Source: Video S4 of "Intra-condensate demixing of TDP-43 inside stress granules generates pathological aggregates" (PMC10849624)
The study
The authors ask what triggers aggregation of TDP-43, an RNA-binding protein linked to ALS and other neurodegenerative diseases, and what part stress granules play. They use cultured cells, purified-protein reconstitution and simulations.

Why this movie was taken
It belongs to the test-tube part of the work. There are no cells. Purified G3BP1 (20 µM) and poly(A) RNA (80 ng/µl) form droplets called minimal stress granules, and wild-type TDP-43 (10 µM) is added in the presence of 2.5% dextran. G3BP1, the stress granule marker protein, is shown in magenta and TDP-43 in green; the RNA is not shown. Layout: small panel at top left, G3BP1 alone; small panel at bottom left, TDP-43 alone; large panel at right, the two channels merged. The clock, in hours and minutes, is printed in the G3BP1 panel and runs from 01:00 h to 11:05 h in the usable frames. The frame interval is not stated. Scale bar 10 µm.

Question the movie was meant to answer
How are TDP-43 and G3BP1 distributed relative to each other in the droplets, and does this change over several hours?

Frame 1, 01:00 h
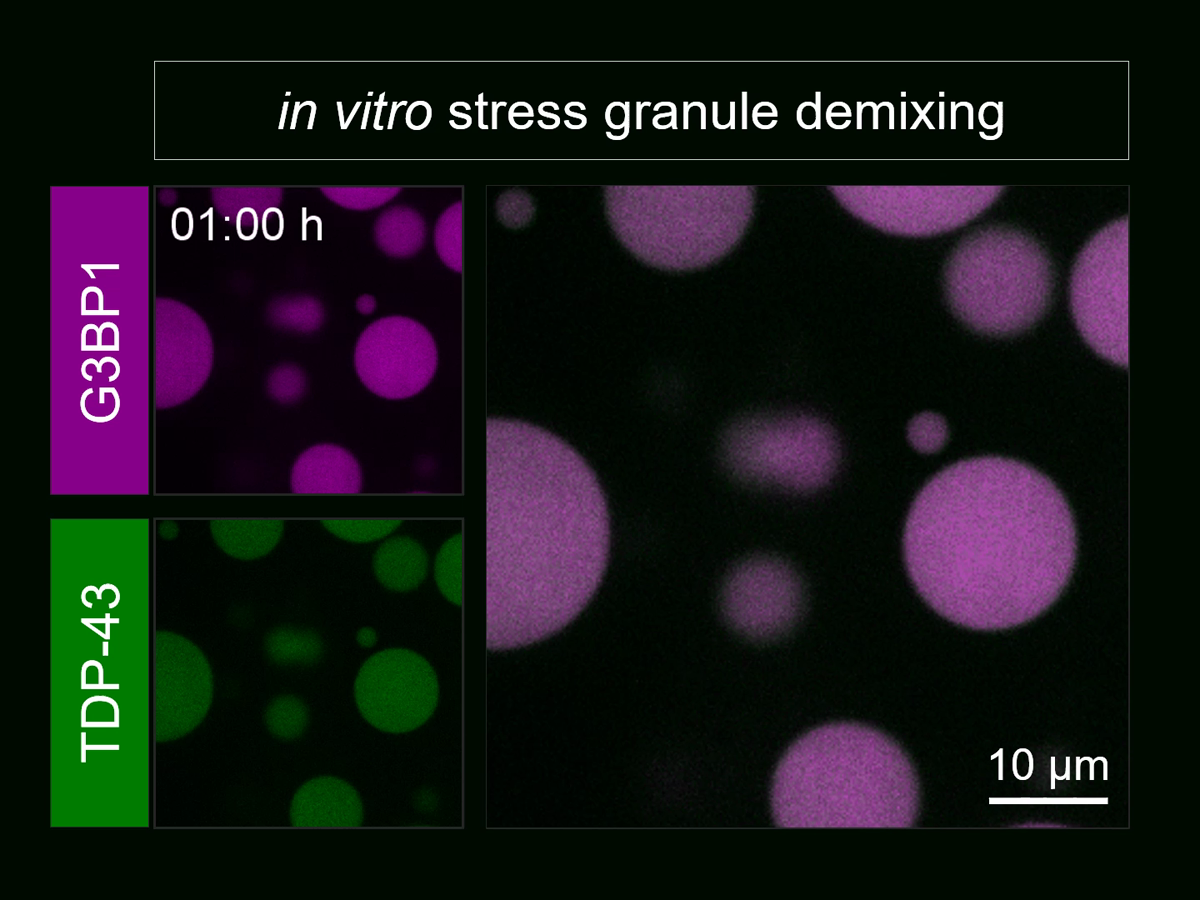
G3BP1 and poly(A) RNA have condensed into droplets that act as a minimal stress granule, and TDP-43 is dissolved in them as a client. In cells, G3BP1 dimers are known to bind RNA released from translation through their RGG regions, and this multivalent network phase-separates. TDP-43 brings RNA-recognition motifs, which prefer UG-rich sequences over poly(A), and a sticky, prion-like C-terminal domain that drives its self-association. Dextran crowds the mixture and favours condensation. With no cells, there are no chaperones or disaggregases to intervene, so any rearrangement must come from these components and their buffer. The experiment asks whether concentrating TDP-43 inside this scaffold keeps it mixed or lets its contacts with itself win over hours.

At 1 h the two proteins form one mixed phase. G3BP1 and TDP-43 fill the same droplets, about 4 to 20 µm across, evenly from centre to edge, with no TDP-43-rich spots or rim at this resolution, and both are depleted outside. The round outlines suggest surface tension is shaping a liquid, though shape alone does not prove fluidity. The blurred, elongated body is probably two neighbouring droplets out of focus; a single frame cannot show whether they are fusing.

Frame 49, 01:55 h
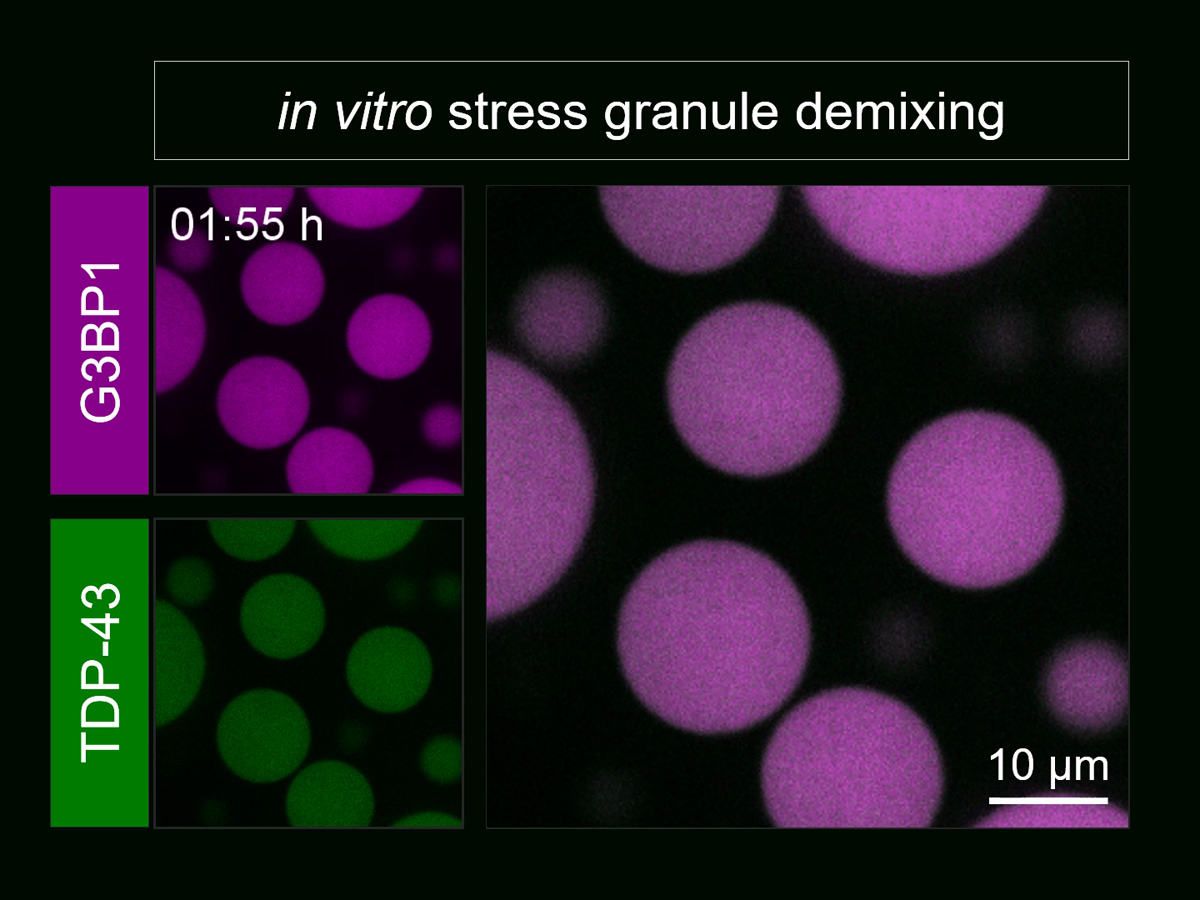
The condensates are coarsening as liquids, while TDP-43 stays dissolved in the G3BP1 phase. Neighbouring droplets coalesce: the two closely spaced droplets of about 10 and 11 µm seen at 01:35 are replaced by one round droplet of about 16 µm at 01:40, and the large pair at the upper edge has become one by 01:10. Relaxation to a sphere within 5 minutes means the G3BP1–RNA contacts still break and re-form, so surface tension can shrink the total interface. The elongated body of the first note was a single round droplet by 01:05, which favours fusion there. The visible pair would make only about 13 µm, and even with the small neighbour that vanishes alongside it the volume falls short, so droplets probably also settle into the focal plane or fuse above and below it.

Fusion has not separated the proteins: TDP-43 still fills each droplet evenly alongside G3BP1, with no resolvable cluster or rim. Nearly two hours of being concentrated in the scaffold has therefore not produced visible demixing, though assemblies below the resolution limit could already be forming.

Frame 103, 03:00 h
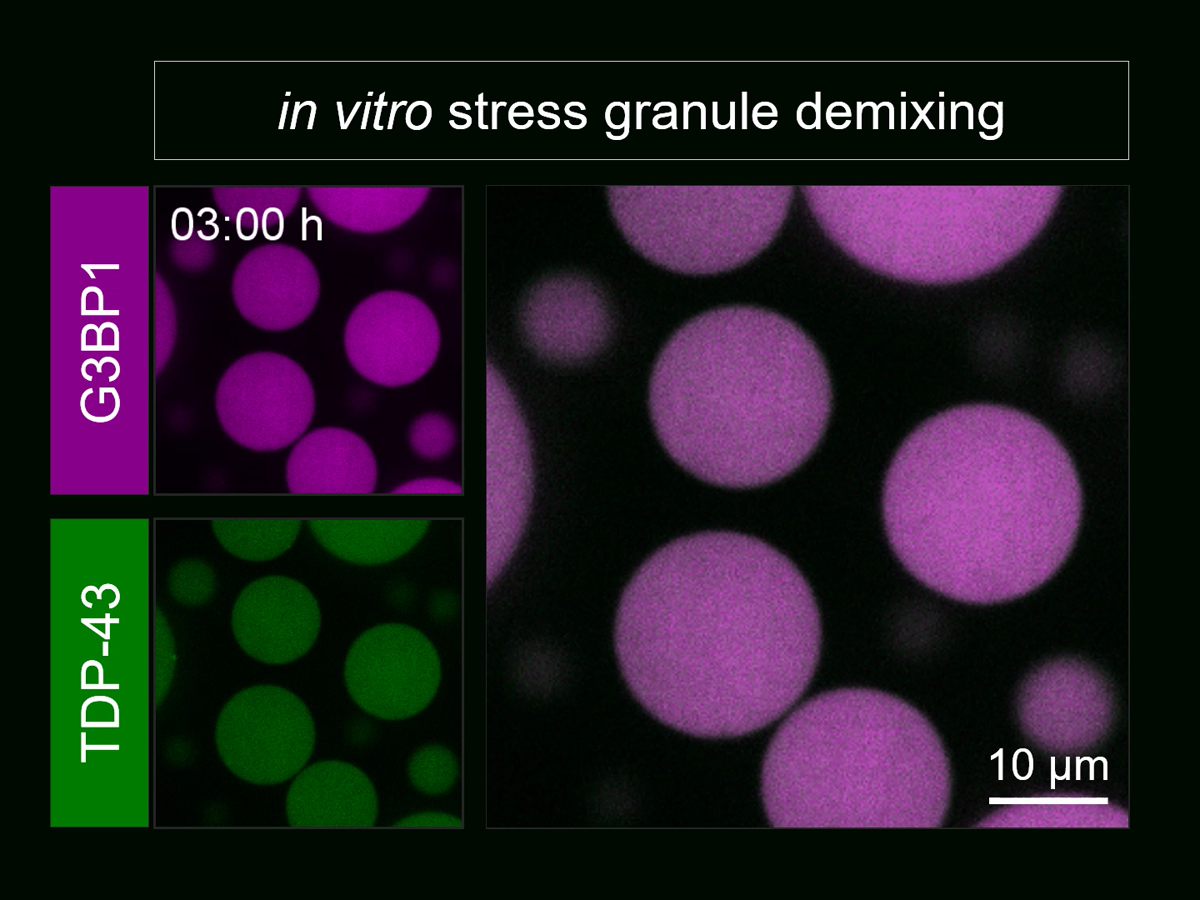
The condensates are still coarsening as liquids, now more slowly, and nearly all TDP-43 remains mixed with G3BP1 after three hours. The droplet on the right widens from about 15 to 17 µm between 02:15 and 02:20, then holds its size. That step is roughly a 40% volume gain if it is a sphere, and no in-plane neighbour is lost, so it probably absorbed a droplet from above or below. The large droplet at the left edge retreats abruptly by 02:00 while the others barely move, perhaps because it merged with a partner outside the field. Other droplets widen only slightly, through settling, small unseen fusions or exchange through solution. The closely spaced lower pair stays separate, so encounters may now limit coarsening, although stiffening is not excluded.

TDP-43 still fills the interiors evenly, but one tiny speck has formed at the surface of the left-edge droplet. It appears by 02:35, stays on the margin through 03:00 while shifting slightly along it, and has no matching G3BP1 signal. It may be a first TDP-43-rich assembly, made there or captured from solution. Any separate phase is otherwise rare or below resolution.

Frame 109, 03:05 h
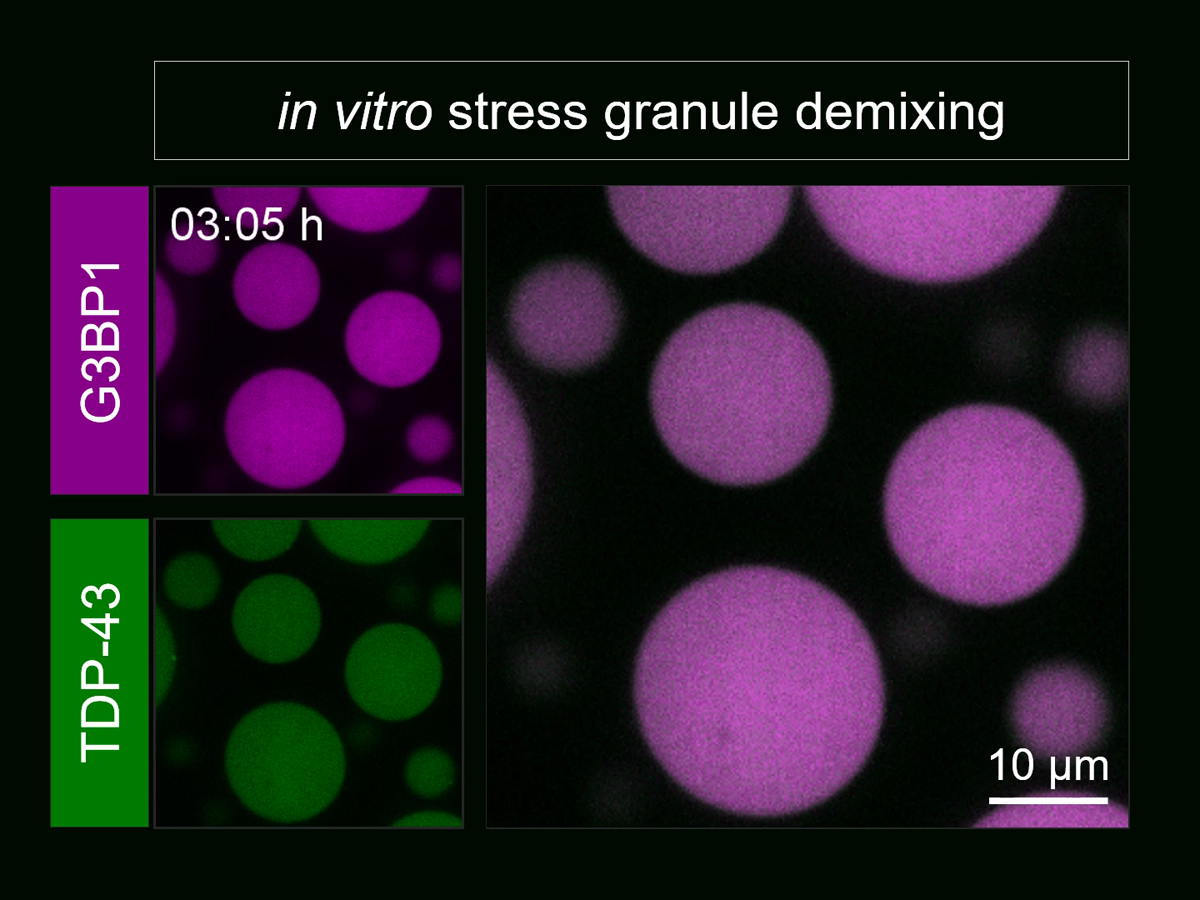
The lower pair, which had stayed separate, has now coalesced into one round droplet within 5 minutes, so the G3BP1–RNA network is still liquid after three hours. Droplets of about 17 and 16 µm become one of about 21 µm, the size expected if two spheres pool their volume. This weakens the stiffening suggested earlier: the wait was probably for contact and drainage of the thin film between them. The small droplets near the upper left and right edges also widen and brighten, probably by settling into focus or through unseen fusions.

TDP-43 merges along with the scaffold and remains even across the new droplet. A small spot inside it is dimmer by the same fraction, about 13%, in G3BP1 and in TDP-43, so it is not a TDP-43-rich phase; it may be dilute solution trapped during fusion, or a shadow cast from outside the droplet. The tiny TDP-43 speck at the margin of the left-edge droplet persists, which makes noise unlikely, but widespread demixing is still not visible.

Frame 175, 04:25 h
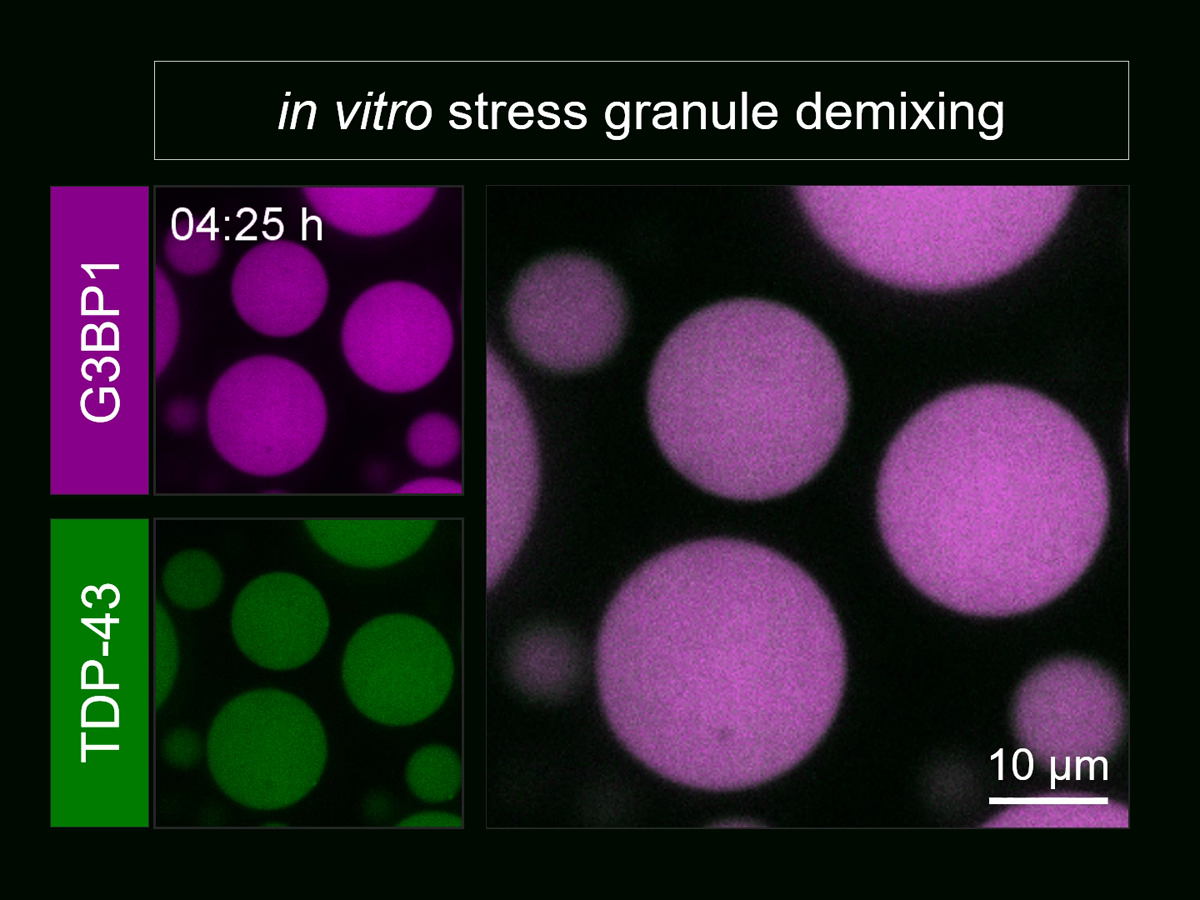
The condensates are still coarsening as liquids at 4 h 25 min, and TDP-43 has not visibly separated from G3BP1 on any scale beyond a speck. The droplet at the upper edge disappears between 03:20 and 03:25 while its larger neighbour widens, so the two probably fused. The right-hand droplet grows from about 17 to 20 µm, in steps at 03:35, 03:55 and 04:00. That is roughly a 50% volume gain if it is a sphere. A blurred small droplet beside it vanishes at the last step, so fusions, partly out of view, probably drive the growth. The large fused droplet stays at about 21 µm, so growth is local rather than uniform swelling.

The small dark spot in that droplet does not belong to it. When the droplet shifted by about 4 µm between 03:05 and 03:10 the spot stayed where it was, and it dims both proteins alike. It is therefore probably a shadow from something fixed outside the droplet, not a nascent phase. The tiny TDP-43 speck on the left-edge droplet lasts until 03:45, more than an hour in all, then leaves view, by dissolving or moving out of focus. A few TDP-43 assemblies can thus persist at a surface while the bulk stays mixed.

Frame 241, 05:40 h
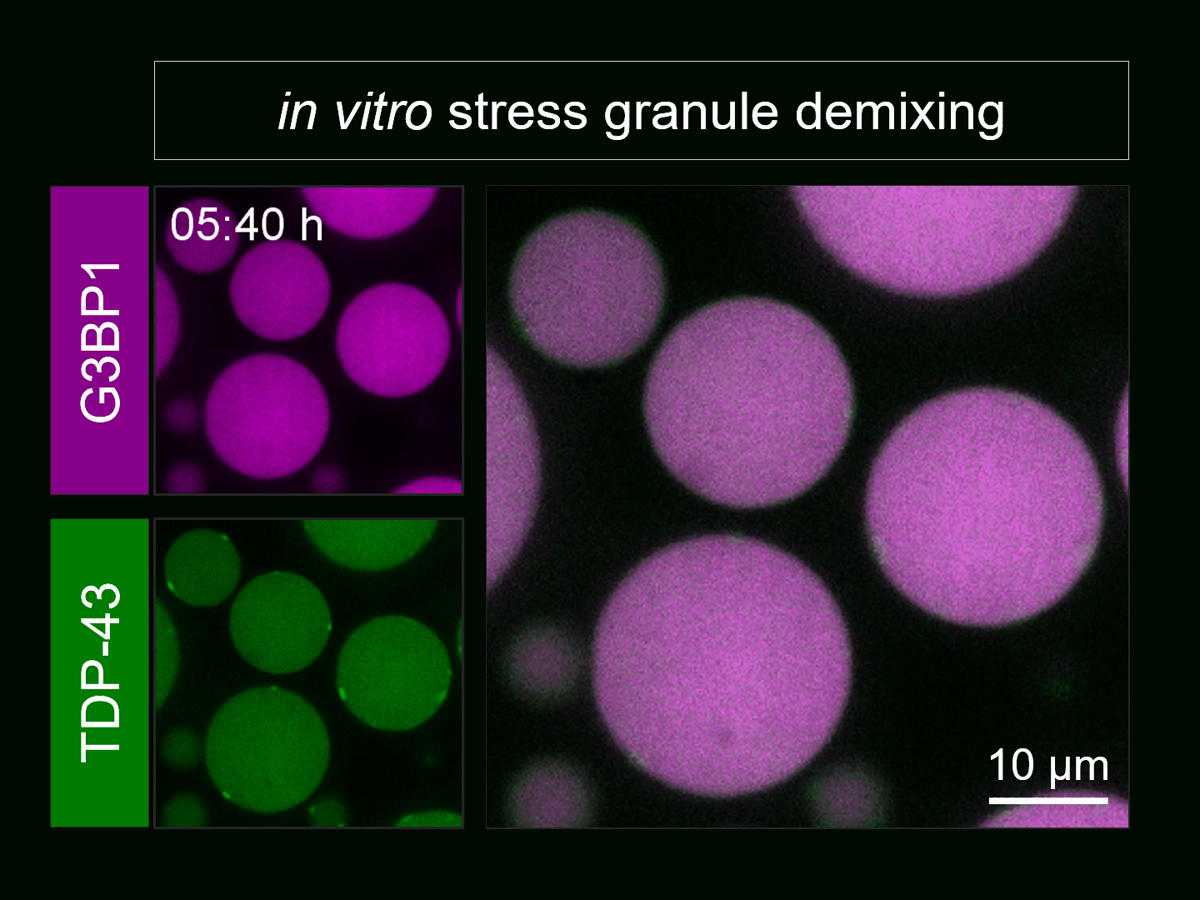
TDP-43 is now starting to separate from G3BP1 on many droplets, and it does so at the droplet surface. A TDP-43 spot shows on the margin of the lower right droplet at 04:40, with more at 04:45 as it widens from about 10 to 12 µm. The large lower droplet carries one by 04:50, patches dot the rim of the upper-left droplet by 05:00 as it too widens abruptly, and by 05:40 most in-focus droplets carry them. A droplet of about 7 µm at 05:15 wears curved caps rich in TDP-43 and poor in G3BP1; it then leaves view, by fusion or drift. At that moment a round TDP-43 body about 2 µm wide appears at the edge of the slightly enlarged right-hand droplet, and by 05:20 the signal lies flatter along the rim.

Probably TDP-43 self-contacts, built up over hours, have passed a nucleation threshold, and the new phase partly wets the interface. Patches that appear as a droplet jumps in size may have been delivered by unseen fusions with small capped droplets, or brought into focus; capture from solution is also possible. Flattening along the rim hints that patches can flow, but turning could look the same.

Interiors still hold even TDP-43, with no measurable loss, so only a small fraction has visibly demixed.

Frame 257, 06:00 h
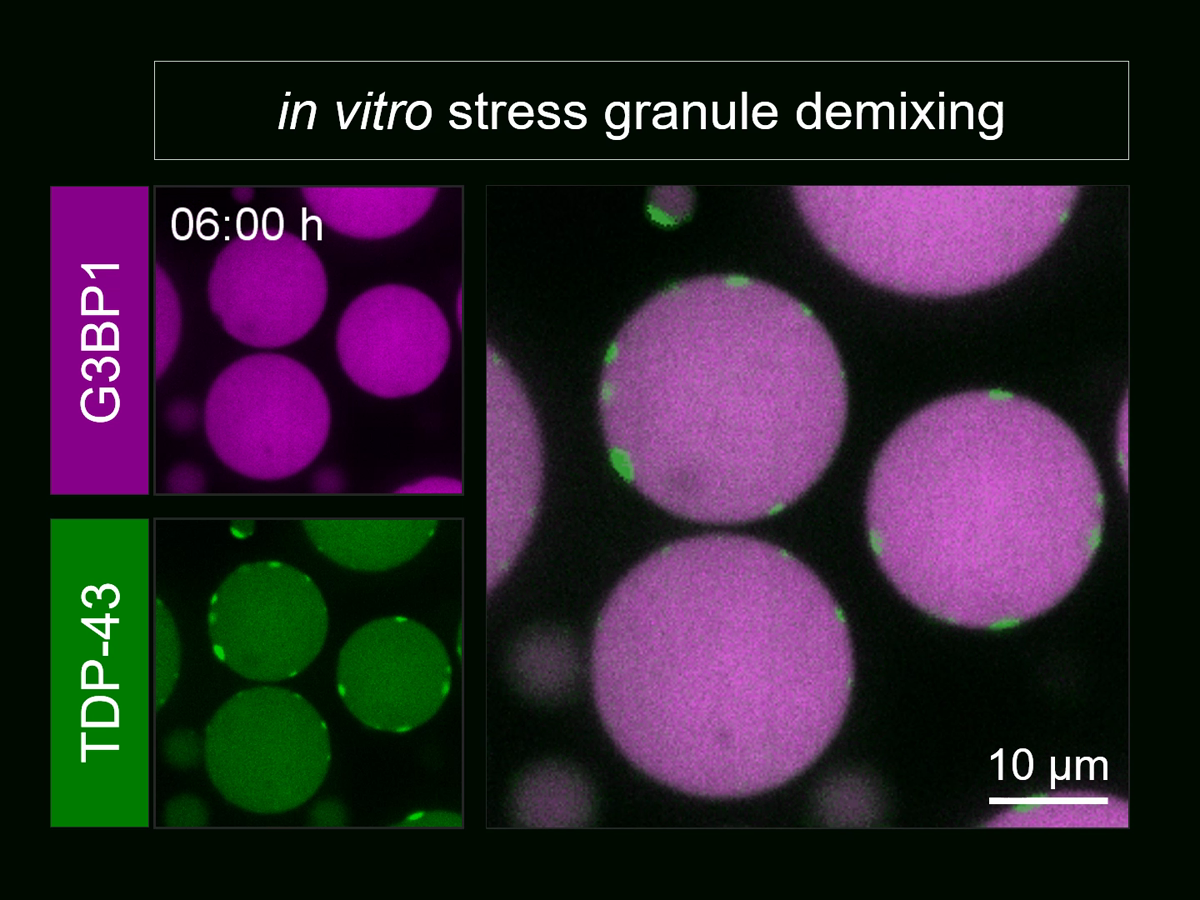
TDP-43 is demixing further into a separate, G3BP1-poor phase that stays on the droplet surface, while the scaffold beneath remains liquid. A lens about 4 µm long appears on the central droplet at 05:45, as that droplet widens from about 18 to 18.5 µm. An unseen fusion probably delivered it, since growth in place would be abrupt, though rotation into focus is possible.

Between 05:55 and 06:00 this droplet and its 14 µm neighbour become one sphere of about 21 µm, as pooled volumes predict. TDP-43 does not remix: patches stud the new rim, including a lens that may be the old one carried along by the flow. Fusion therefore gathers patches and may bring them together. Their lens shape suggests partial wetting, but not whether they are fluid. On the right-hand droplet, patches largely hold position, so sliding is not general.

A small droplet entering view carries a TDP-43 cap. Interiors retain even TDP-43, so demixing is incomplete.

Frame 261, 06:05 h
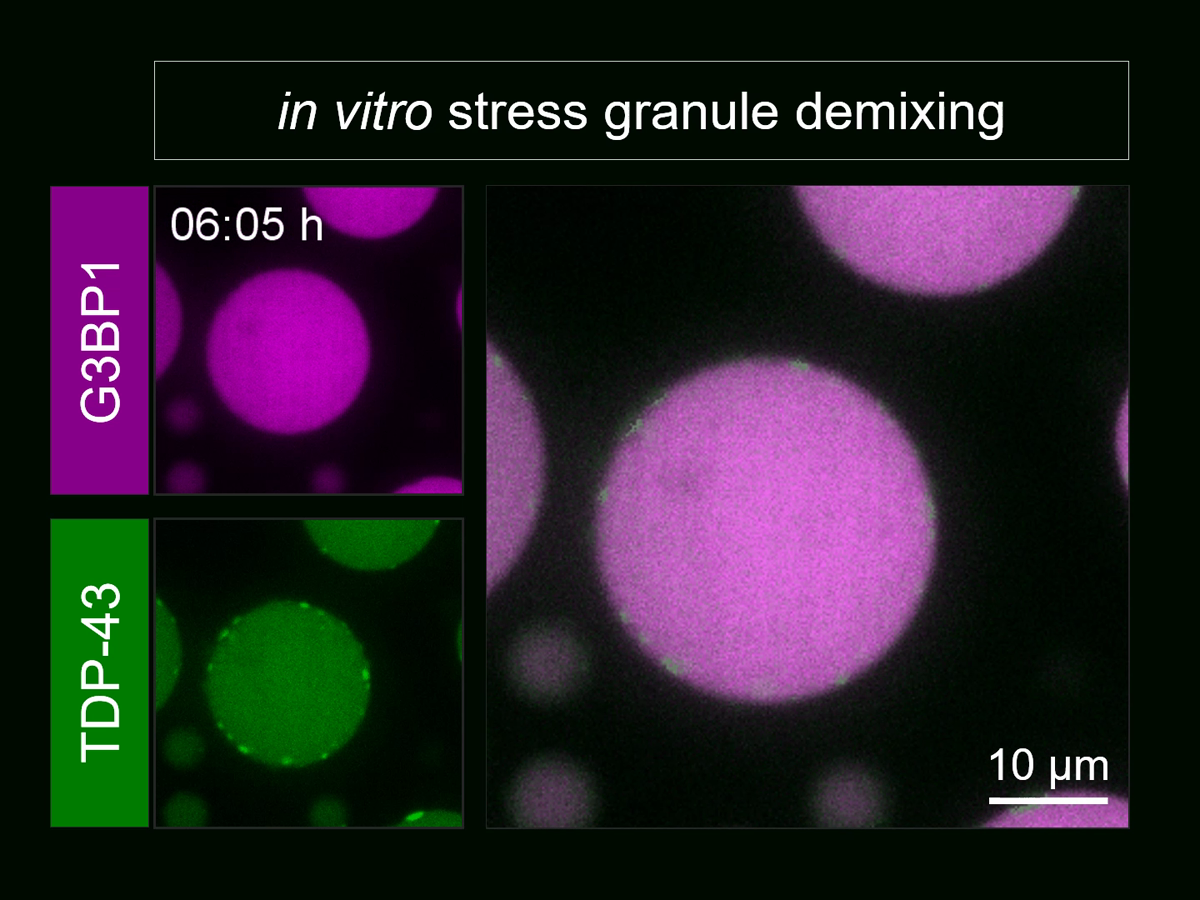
Three condensates have coalesced into one within 5 minutes, so the G3BP1–RNA scaffold still flows readily at 6 h even while its surface carries a second phase. Droplets of about 21, 22 and 20 µm are replaced by a nearly round one of about 29 µm. Two of them would make only about 27 µm and all three about 30 µm, so all three probably joined, perhaps because one fusion brought the next pair into contact. The small TDP-43-capped droplet has also gone, by fusion or drift.

TDP-43 patches survive and stay at the rim, so they are neither engulfed nor fully remixed. Fusion removes roughly a third of the total surface, which should crowd the patches, yet those on this rim are small and scattered. The larger ones were probably carried above or below the focal plane, though breakup or partial dissolution is possible. The patches' paler look in the merge is weak evidence for remixing, because an unfused droplet's patch also pales there while staying bright in the TDP-43 channel.

